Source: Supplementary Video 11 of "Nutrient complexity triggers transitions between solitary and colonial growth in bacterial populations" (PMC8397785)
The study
The authors grow the aquatic bacterium Caulobacter crescentus in microfluidic chambers and follow single cells by time-lapse microscopy, to ask how growth and behaviour depend on whether the carbon source is a polysaccharide (xylan) or its constituent monosaccharide (xylose). Division in this species gives a sessile stalked cell and a motile, flagellated swarmer cell.

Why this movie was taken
It is a control for the nutrient-switch experiments. A chamber fed with xylan is given a mock switch to xylan again, by reconnecting the tubing to another syringe. Strain CB15 cells express the fluorescent protein mKate2 constitutively (shown in magenta); it marks the cells and is not a reporter of nutrient or enzyme state. One panel shows one chamber, 60 × 60 µm and 0.56 µm high, in which cells form a monolayer; medium enters by diffusion. Frames are stated to be 8 min apart. The printed clock runs from 0 h to 6 h; the label changes from "Xylan" to "+Xylan" at the switch. New medium reaches cells about 20 min after a switch. No scale bar.

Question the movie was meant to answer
Does the switching procedure itself, without a change of nutrient, alter the number, arrangement or movement of the cells?

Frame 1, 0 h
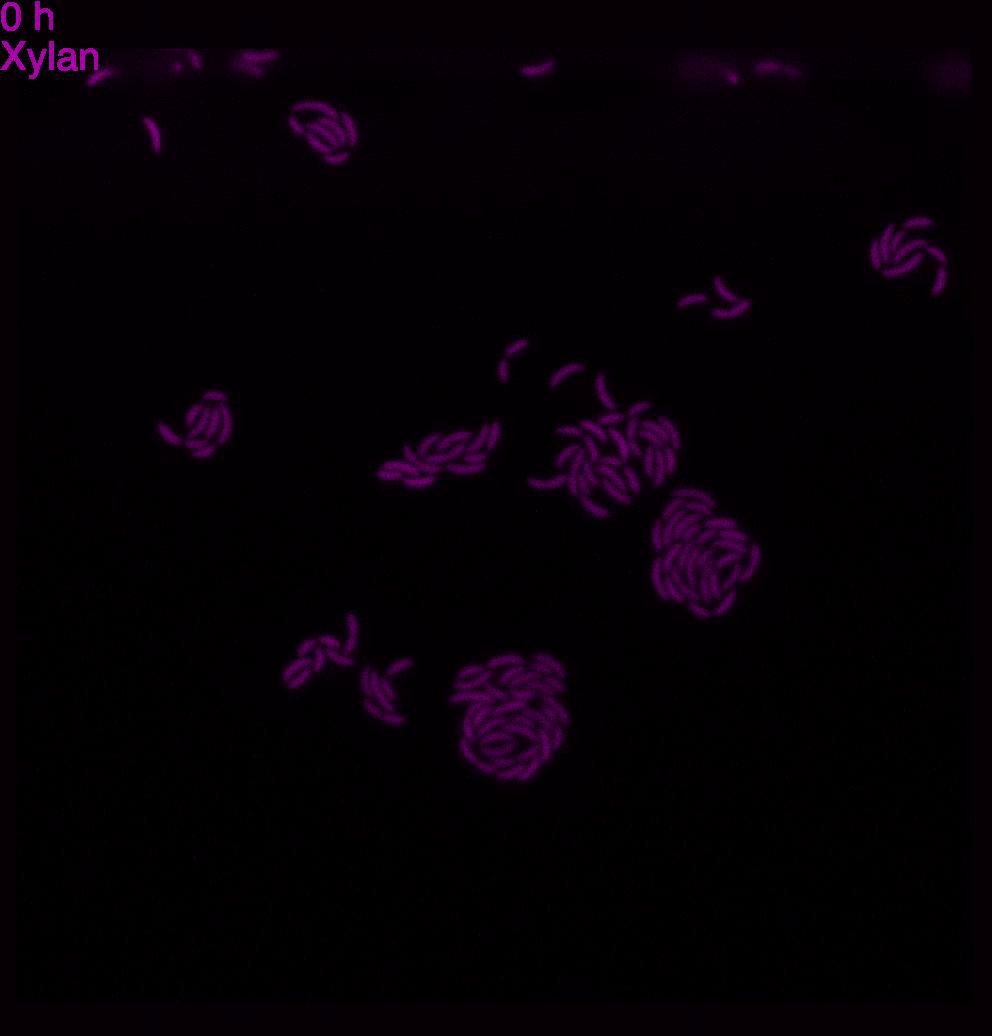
Caulobacter crescentus is growing here on xylan, a polymer too large to be taken up whole. From other work, such cells cut xylan with secreted or surface-bound enzymes and import the small sugars released, some of which diffuse away and can feed neighbours. Staying close to sisters can therefore pay, although crowded cells may also compete. Each division yields a sessile stalked cell and a flagellated swarmer, so local density depends on whether newborn swarmers stay or leave.

At the start, about 140 cells live mostly in separate groups with large empty areas between them. The groups range from three or so cells to dense monolayer patches of a few dozen, in which curved cells nest side by side and wrap around one another, as expected when daughters remain beside their mothers. One large group is looser, with gaps between its cells, and only a few cells sit alone. One frame cannot show kinship, but the study's lineage-tracked movie of this same chamber can: most groups descend mainly from one founder, the lowest patch from two, and the small group at the chamber mouth from several. The leftmost and two-lobed groups share a founder although they lie apart. Cells therefore both stay with kin and settle elsewhere. mKate2 marks the cell bodies and says nothing about enzyme state.

The mock switch will test whether reconnecting the tubing, with xylan unchanged, is enough to disperse these groups or disturb their growth.

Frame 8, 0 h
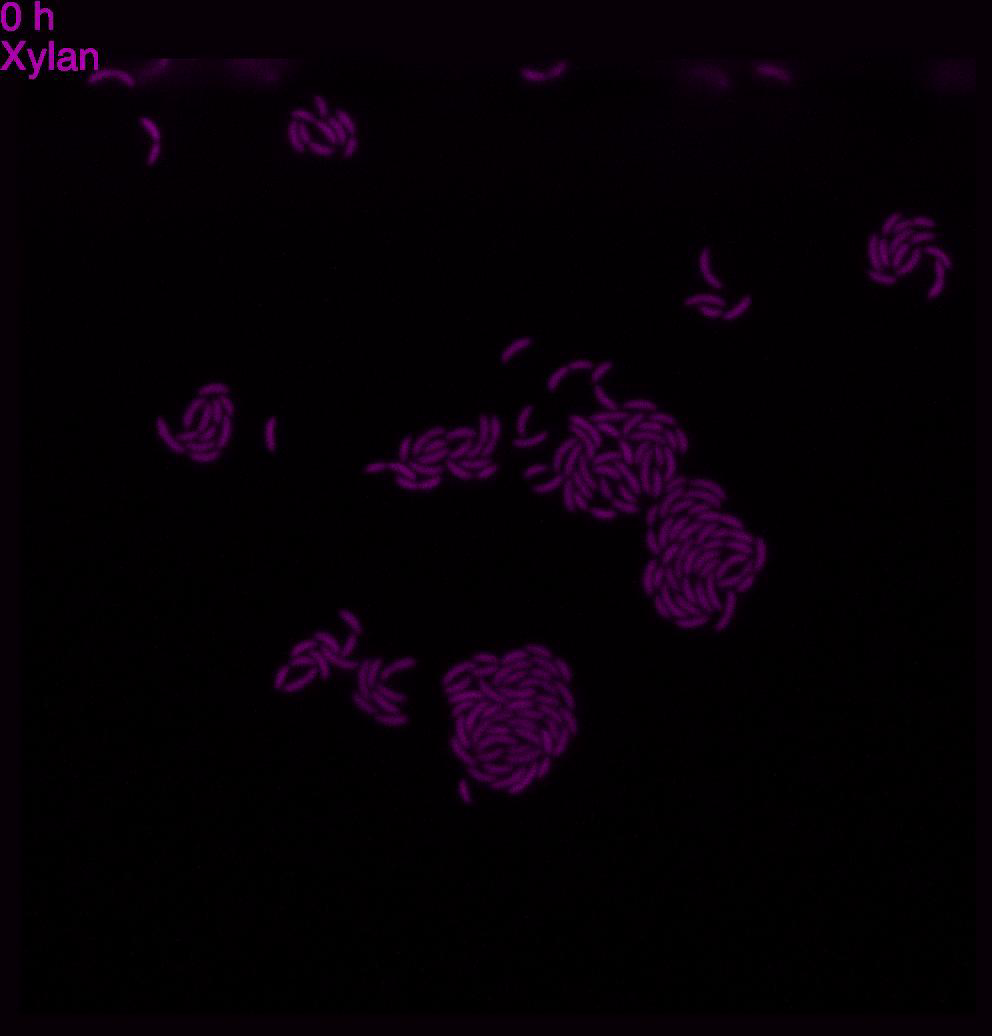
The cells keep growing and dividing on xylan, and most daughters stay with their group. The two largest dense patches gain cells and spread at their edges, while the looser group fills many of its gaps and now touches its dense neighbour. This contact needs no attraction: two patches enlarging side by side would meet anyway, although arriving cells may have contributed.

A minority of cells move on. One of the pair above the loose group is gone early in the interval, and the small group near the chamber mouth loses an outer cell before rebuilding its number, probably by division. Late on, isolated cells appear beside the leftmost group, between the strip-shaped and loose groups, and below the lowest patch. These are probably swarmers. Lineage tracking of this chamber gives the newcomer beside the leftmost group the same founder as that group, so it may be a daughter that went only a short way, although the two-lobed group shares that founder too. This newcomer turns while staying in place, as if held at one pole, perhaps by early surface attachment. This local turnover precedes the mock switch, so it is the baseline for judging any disturbance.

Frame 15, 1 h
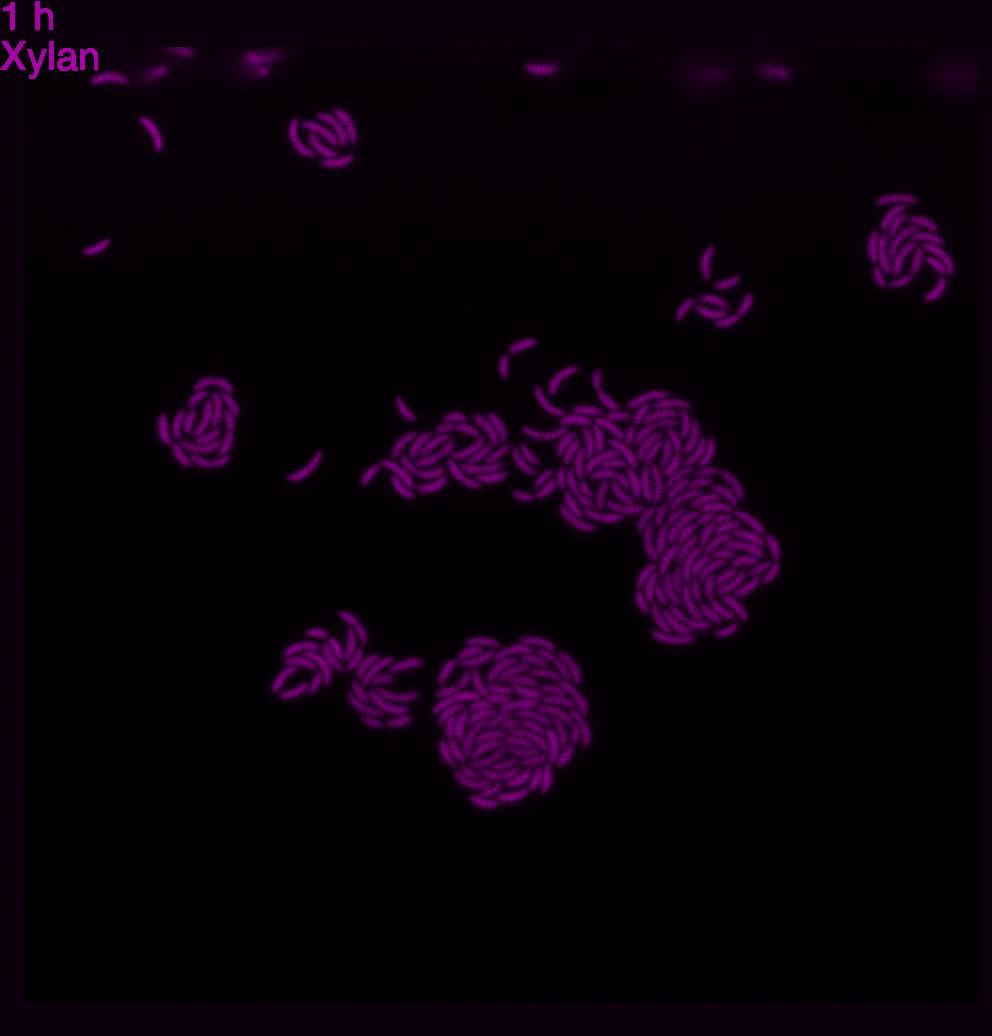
The groups keep growing on unchanged xylan, while some newborn cells leave and others settle. The two large dense patches gain cells and widen, and the loose group merges more broadly with its neighbour as gaps fill. The strip-shaped group has nearly reached it too, helped by cells in the narrowing gap. This mostly looks like division in place.

An elongated cell near the chamber mouth divides and releases a daughter. Its outer half first swings free at the shared pole, then is gone one frame later, when a single cell has settled about 4.5 µm away and stays nearly still. Lineage tracking of this chamber assigns that cell to the same founder, so it is most likely the departed swarmer daughter and not the other single that was moving below the mouth group just before. The newcomer beside the leftmost group shifts a few micrometres early on, and a cell of the same lineage then remains in the new spot and lengthens. That weakens my suggestion of attachment at the first site. The uniformly stronger mKate2 signal probably reflects imaging.

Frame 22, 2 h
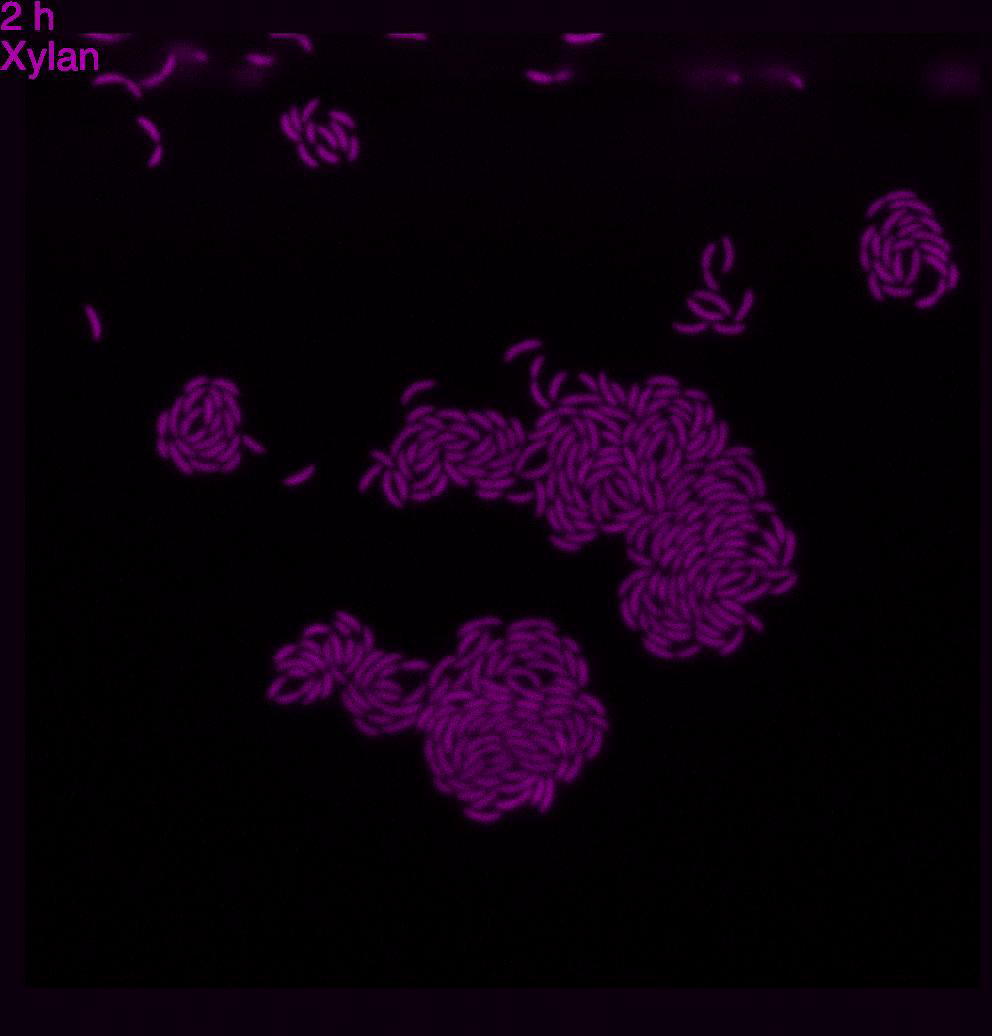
The groups keep growing on unchanged xylan, and division in place now joins neighbours that were separate. The lowest patch widens until about mid-interval, when it meets the two-lobed group beside it. The strip-shaped group also joins the loose group as cells fill the gap between them. Because neighbours push outward while the rest of each group stays put, crowding is enough to explain both contacts, though joined groups may now share xylan breakdown products more readily.

Singles show the other fate. The lengthened cell beside the leftmost group shortens as a short cell appears nearby, probably a division releasing a swarmer. One frame later that short cell is gone and a short cell lies against the leftmost group, so the swarmer probably moved only a few micrometres and docked there. The elongated cell near the chamber mouth regrows and becomes two, still end to end. The lone cell I described as staying put moves in two steps of a few micrometres at most, keeping the same lineage, so its first attachment was not lasting. All this precedes the mock switch.

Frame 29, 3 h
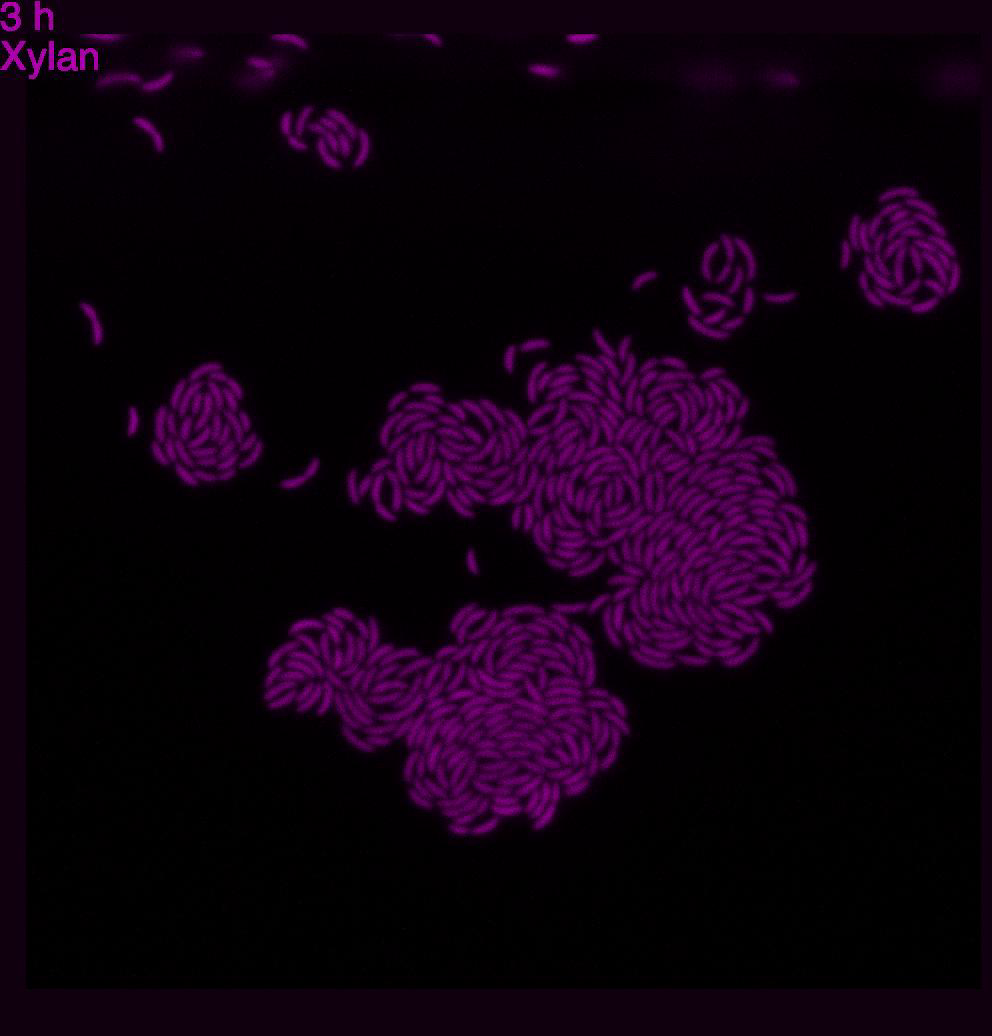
Division in place still drives most of the expansion on unchanged xylan, but motile cells now help link the groups. The dense patches widen, and the strip-shaped group's junction with its neighbour thickens. Short cells, probably swarmers, begin appearing in the bay between the upper complex and the lowest patch. Some change place or vanish within a frame or two. Around mid-interval one such cell is docked on the shoulder of the lowest patch, and about two frames later it lies end to end with a cell at the opposite front, spanning the last narrow gap. Both remain there. Lineage tracking of this chamber assigns the first to the loose group's founder and the second to its dense neighbour's, so a cell that crossed the bay helped build this bridge as the fronts grew together.

Near the chamber mouth, the end-to-end pair separates; one cell disappears and the other stays, as expected of a swarmer leaving its stalked sister, though nothing here marks which is which. The short cell touching the leftmost group is soon no longer distinguishable there, so it left or was packed in. The small loose group to the upper right becomes more compact as its outer cells shift, ending with two singles nearby. The mock switch has still not occurred, so this exchange is baseline behaviour.

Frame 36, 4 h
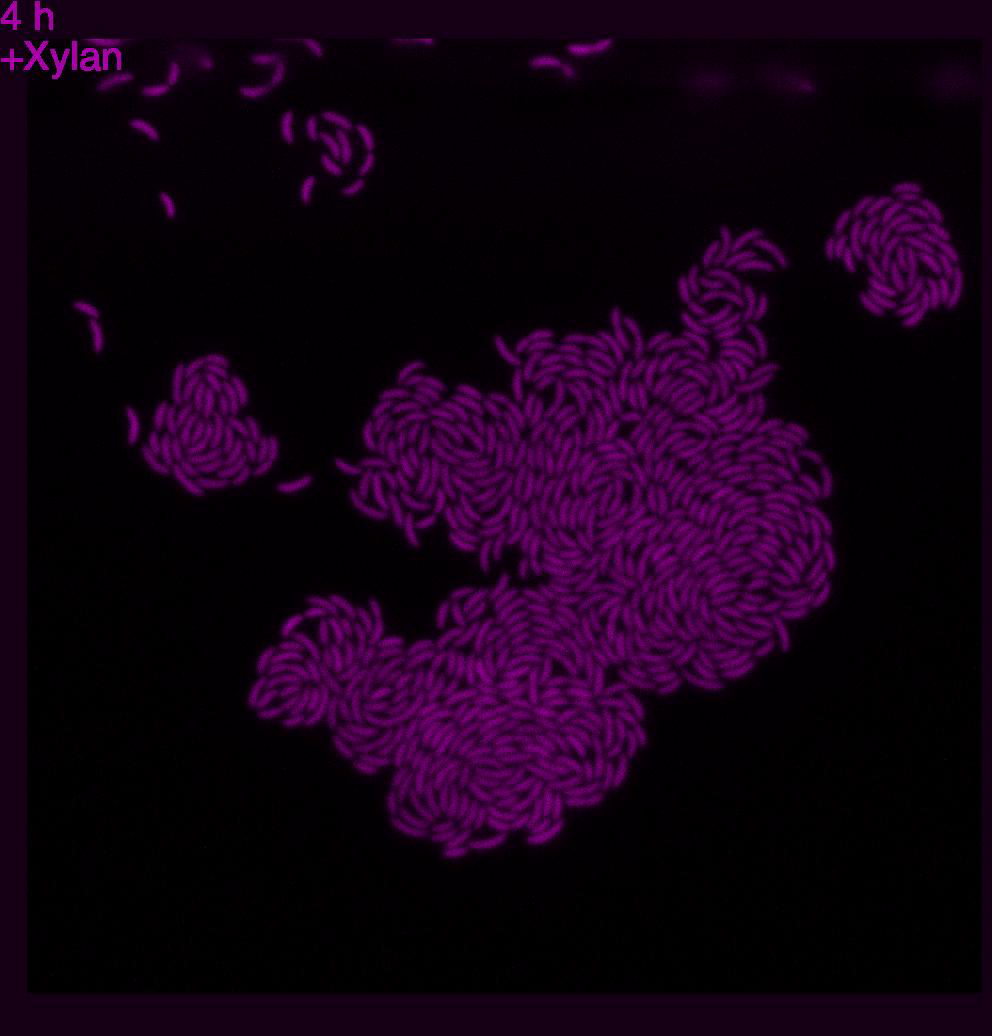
The cells keep growing through the mock switch, and the groups stay together. Before it, division thickened the two-cell bridge into a broad junction between the upper complex and the lowest patch. The single in the bay reached the upper front and stayed; lineage tracking of this chamber gives it a founder from the lowest patch, so a motile cell changed groups. The small loose group to the upper right also became linked to the complex, through cells filling the gap.

Singles also divide and part: the cell between the leftmost and strip-shaped groups shortens before the switch, and the lone cell above the leftmost group becomes an end-to-end pair. Near the chamber mouth another such pair parts just before the switch, one cell resettling about 3 µm away.

The label changes only about two frames before the end, so the new xylan has probably not reached the cells, and only handling or flow disturbance can be judged. Most groups hold their arrangement. The small group near the chamber mouth opens up, and the far-right group shifts outward on one side, leaving a notch. Handling could have caused this, but loose groups rearranged before the switch too, and no wider dispersal is visible.

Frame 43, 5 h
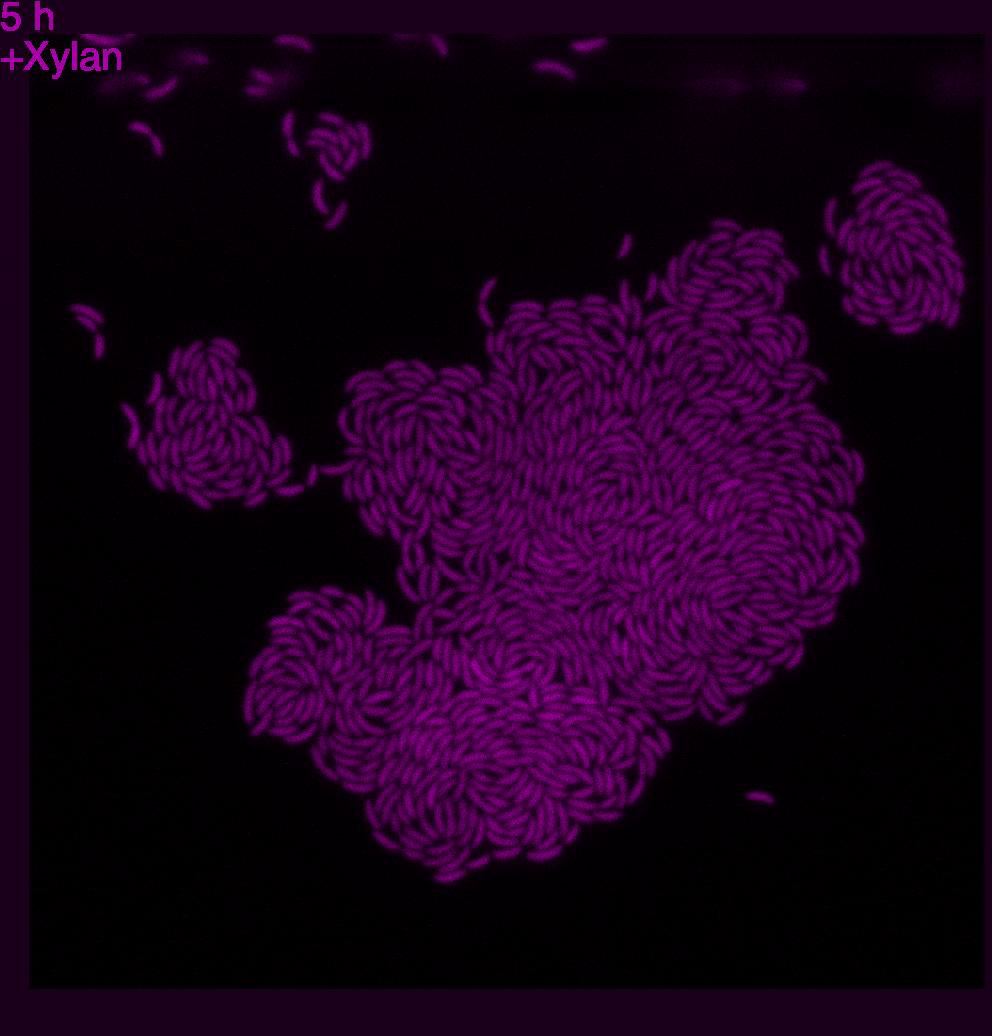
The cells keep growing in place, with roughly a third more cells by the end, and the groups show no wider dispersal although the replacement xylan has probably now reached them. Division pushes the large complex outward on most sides and fills the inner bay, where cells from the upper complex and lowest patch meet about halfway through. The loose upper-right lobe becomes dense and joins broadly.

The far-right group's displaced side first fans out further and breaks up, leaving two cells standing clear about 25 min after the label change, then the notch closes. The body of the mouth group tightens while two cells stay strung out from it. Handling or flow may have contributed, but the loosening was local and brief.

Singles add another link. The cell between the leftmost and strip-shaped groups stays put, and by late in the interval a short chain spans the gap. Lineage tracking of this chamber gives the whole chain the leftmost group's founder, including cells already lodged on the strip's edge.

Swarmer-like exchange continues at low level. The lower single near the mouth vanishes as another cell appears briefly beside the left pair, perhaps the same one. A newcomer below the complex, from a lineage of the lowest patch, holds position, then shifts about 5 µm. Such movements occurred before the switch, so they do not indicate a response to it.

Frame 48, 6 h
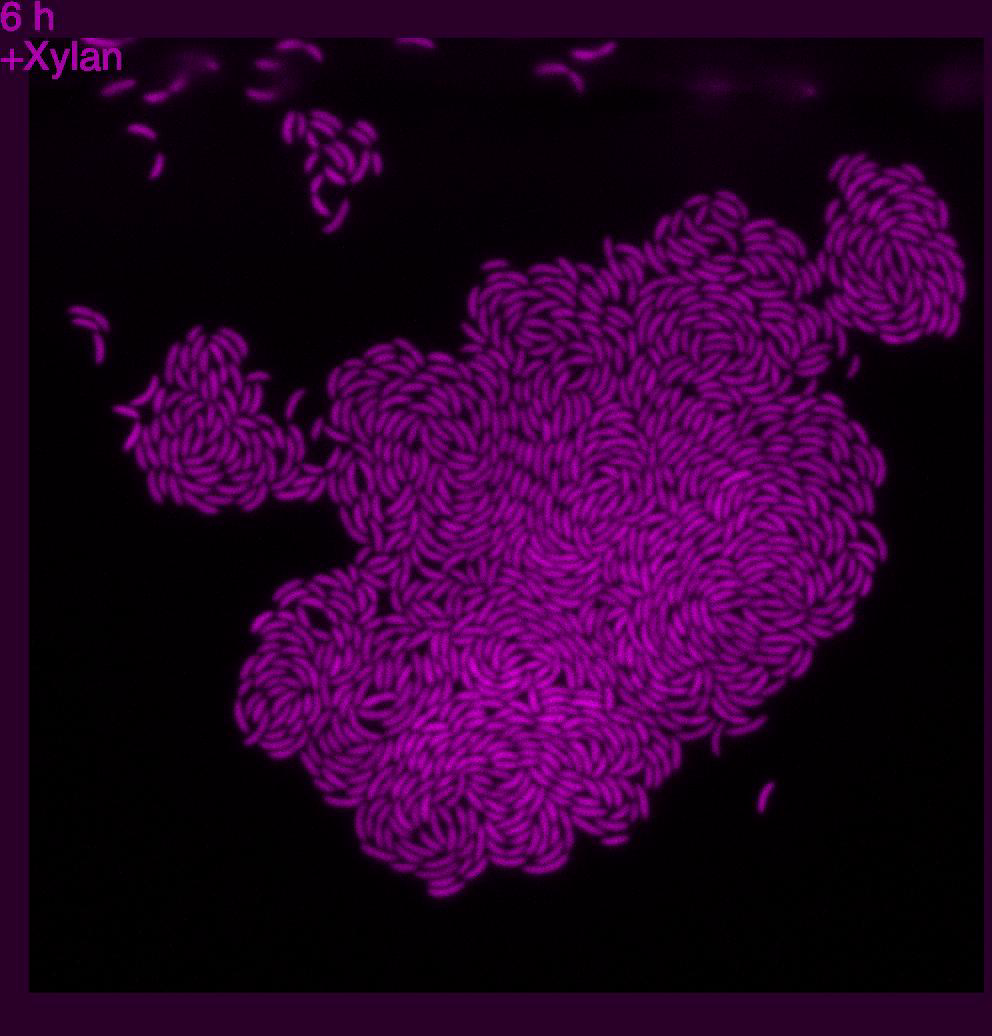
The cells keep growing in place well over an hour after the mock switch, and the groups join further rather than disperse. Dividing cells probably push the complex's upper front outward. The cell beside it becomes an end-to-end pair; the front takes in the inner one while the outer one is soon gone. The left bay narrows. Cells also appear between the complex and the far-right group, turning a gap into a junction from about mid-interval; growth and arriving swarmers probably both contribute. The thin chain to the leftmost group becomes several cells wide.

Low-level exchange continues. The single above the upper front soon disappears, and other short cells appear near the complex. The lone cell below lengthens and pivots late without moving far, perhaps held at one pole.

The small group near the chamber mouth abruptly opens again at the end. This repeat, long after handling, weakens my suggestion that the switch loosened it. The stronger mKate2 signal is probably imaging, since isolated and crowded cells brighten together by roughly 40 to 50%, partly in a single step between two frames. In this chamber, the procedure alone produced no sustained dispersal or visible growth arrest.

